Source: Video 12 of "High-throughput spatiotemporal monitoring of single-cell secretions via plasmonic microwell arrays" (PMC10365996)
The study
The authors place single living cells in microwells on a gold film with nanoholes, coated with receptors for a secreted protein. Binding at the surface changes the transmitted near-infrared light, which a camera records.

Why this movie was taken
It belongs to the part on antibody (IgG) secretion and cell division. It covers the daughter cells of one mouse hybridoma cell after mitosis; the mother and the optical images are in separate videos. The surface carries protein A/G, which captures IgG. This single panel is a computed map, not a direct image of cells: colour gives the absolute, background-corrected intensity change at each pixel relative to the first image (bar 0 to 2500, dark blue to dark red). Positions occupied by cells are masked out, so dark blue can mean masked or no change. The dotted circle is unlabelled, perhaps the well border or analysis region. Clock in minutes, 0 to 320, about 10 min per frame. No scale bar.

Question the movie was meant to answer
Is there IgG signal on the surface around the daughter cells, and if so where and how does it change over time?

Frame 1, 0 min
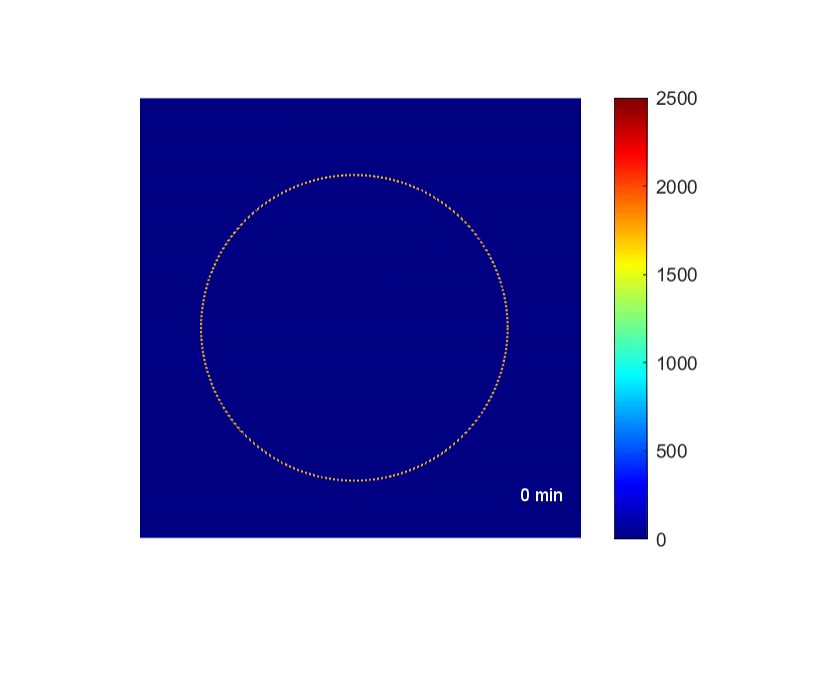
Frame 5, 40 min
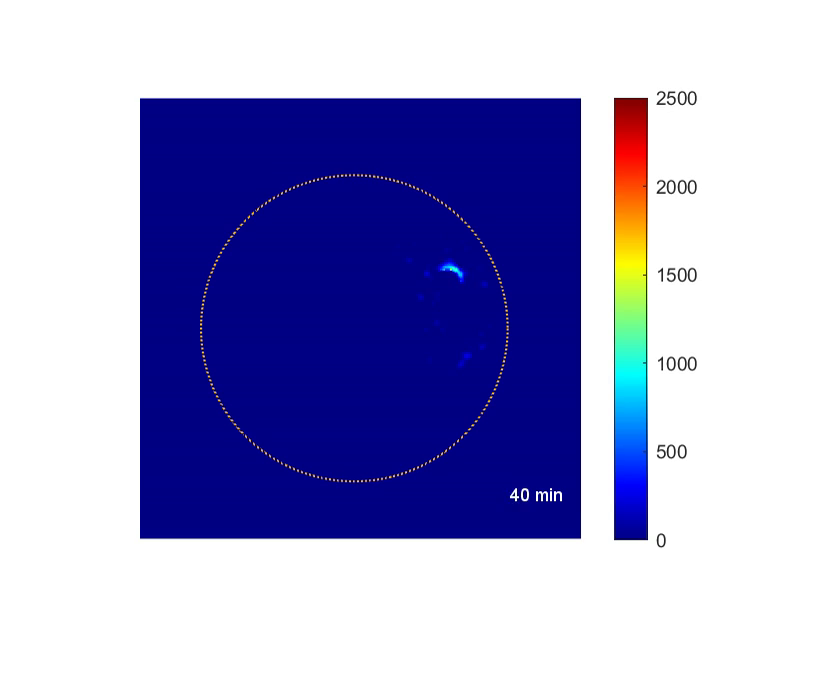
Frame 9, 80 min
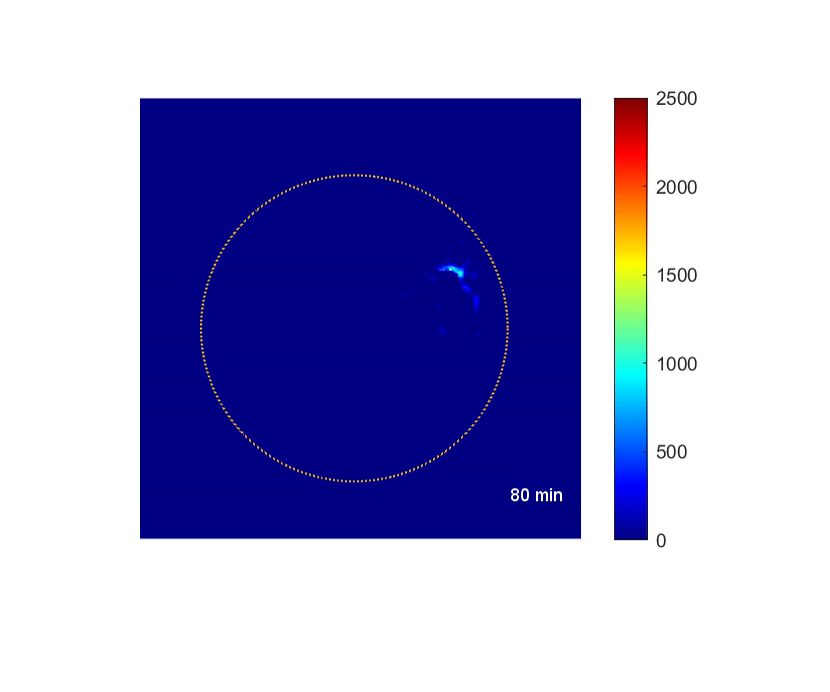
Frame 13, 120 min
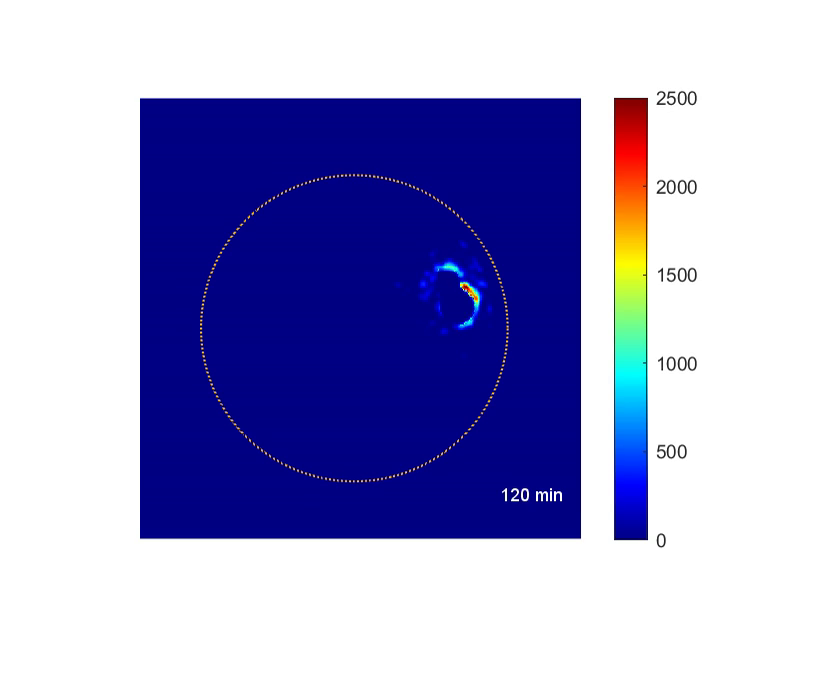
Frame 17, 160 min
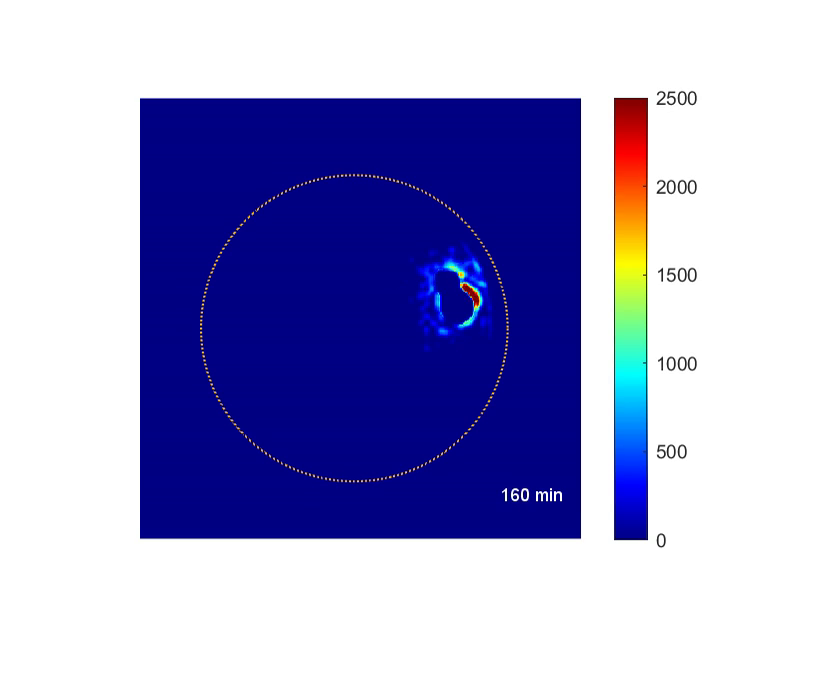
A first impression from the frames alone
Daughters build a halo although their mother's map stayed nearly empty. Frames: there is almost no outer signal until about 120 min, a surrounding halo by 170-180 min, and a broader, stronger one later. Earlier notes record that the mother's map, followed for 220 min, showed only a transient rim spot. Knowledge: secretory trafficking is reduced in mitosis, but mitosis is short compared with the mother's silent record. Inference: detectable secretion may have switched on, or risen above threshold, after division, as a cell-cycle-dependent change or a change of secretory state inherited by the daughters. Two cells instead of one, a different position or a sensitivity difference could contribute.

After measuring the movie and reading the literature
Daughters' antibody halo; mother's silence is doubtful
Two daughter cells build an antibody halo that their mother's processed map lacks, as the paper already reports, but in this one lineage the mother's own video shows weak dimming of the floor beside her that the map processing could have hidden, so "off before division, on after" is not established.

A mouse hybridoma cell was followed on an IgG-capturing gold surface before and after it divided. In the processed maps the contrast is plain. The daughters' map starts with a rim spot, has little outer signal until about 120 min, surrounds the pair by 160-180 min, and keeps growing to 320 min. The mother's map holds only a tiny intermittent spot over 220 min.

This is not new. Fig. 4a-c and the text make it a headline result: the mother "did not secrete" and both daughters began "right after mitosis". The switch appears in 1 of 2 lineages; the other mother already secreted. A later paper from this platform, with a cell-cycle reporter, reports higher IgM secretion in G1 and a rise after division. A cell-cycle effect is therefore plausible, but neither movie carries a phase marker.

The useful step was to test the mother's silence in her optical video. On this sensor, binding around the daughters appears as floor dimming: 2.0% next to the cells at 200 min (placebo SD 0.08). The mother shows 1.15% (placebo SD 0.16), beyond all 15 cell-free sites in her well, and it fades with distance. Her slope, 0.28% per hour, is not far from the daughter pair's first two hours, 0.41%. The clear change is an acceleration at 130-200 min of the daughters' record, not a step at its start.

Why would her map be blank? Her whole well brightened by roughly 3.5 grey levels. The published pipeline takes the absolute change first and then subtracts the reference mean plus three standard deviations, so dimming that merely offsets brightening becomes zero. As a control, I gave the daughters' frames the same brightening: their emulated signal at 200 min fell from 416 to 2.

Several results count against this reading. Removing the common change leaves the mother at only 67, against 612 for the daughters at 200 min, so masking is not the whole difference. My emulation does not reproduce her published spot over time. The area outside her well also brightened early, so part of the brightening may be video scaling. Her dimming is lopsided, with a streak to one side, weaker in the upper-left sector. No IgG-negative cell was analysed, so an optical gradient remains possible. Two cells instead of one, and re-zeroing after a blanked gap, also contribute.

Verdict: the observation is confirmed and published. A larger signal after division is supported. A true off-to-on switch, or an inherited change of state, is not shown by this single lineage. That the mother was a weak secretor is possible but untested.

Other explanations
1. A true switch-on at or after division, as the authors read it (about 30%). For: blank mother map, flat total-signal curve, large daughter signal. Against: near-cell dimming in 1 of 1 mother's video; a slow start, then acceleration at 130-200 min of the daughters' record.
2. Cell-cycle-dependent increase, G1 or early S above late G2/M (about 45%, compatible with the best account and with rival 1). For: the same platform later finds higher IgM secretion in G1. Against: no phase marker here; one lineage; the second lineage's mother already secreted.
3. Two cells, or greater contact, instead of one (contributes, not sufficient alone). At 200 min the daughters' dimming is 1.7 times the mother's; the 130-200 min slope is about 3 to 4 times hers.
4. Mother dimming is an illumination, focus or medium gradient, or non-specific (about 40%). For: streak, early drift, changing well rim, no IgG-negative control movie analysed. Against: centred near the cell, absent from 15 of 15 placebo sites.
5. Daughter halo is an optical artefact (under 5%). Against: signed dimming, stationary, cumulative, more than 20 placebo SD, drift below 0.1 px. Supplementary Fig. 7 shows populations without IgG or without protein A/G about two orders lower in total signal.
6. Re-zeroing hides history: each map has its own first image and about 3.7-6.4 h is blanked. My bridging comparison gives -0.94% near the cell against placebos of -0.74 to +0.32; suggestive only, because geometry and contrast changed.

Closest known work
PMC10365996 (opened): same lineage, same contrast, same claim. Left as new: only the signed check of the mother's video and the demonstration that her well's brightening could erase a halo in the map.
PMC12021086 (opened): same platform with a FUCCI reporter; IgM-secreting B2A2 cells secrete faster in G1 than in S or G2/M, and a followed mother shows reduced secretion at the end of G2/M and a rise in the daughters' G1. It does the phase-reporter test the first reader suggested; it differs in isotype, cell line and a secreting mother.
PMC9263219 (search result only, not opened): review of Golgi unlinking before mitosis, general background.

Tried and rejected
Mother rim spot as steady secretion: rejected, intermittent and absent from 170 min. Drift as the cause of the daughter halo: rejected, shifts below 0.1 px. Drift as the whole cause of the mother dimming: about 0.2 px drift is present, but the effect survives registration and a limit excluding the wall zone. Masking as the whole mother-daughter difference: rejected, because with the common change removed she still stays well below the daughters. Straight-line fit of the thresholded daughter sum (R2 0.90): not used for onset, because thresholding sets the intercept. Bridging the mitosis gap: suggestive only. Searches for other mother-daughter IgG secretion records and for this processing problem found nothing closer than PMC12021086. No IgG-negative cell was tested.

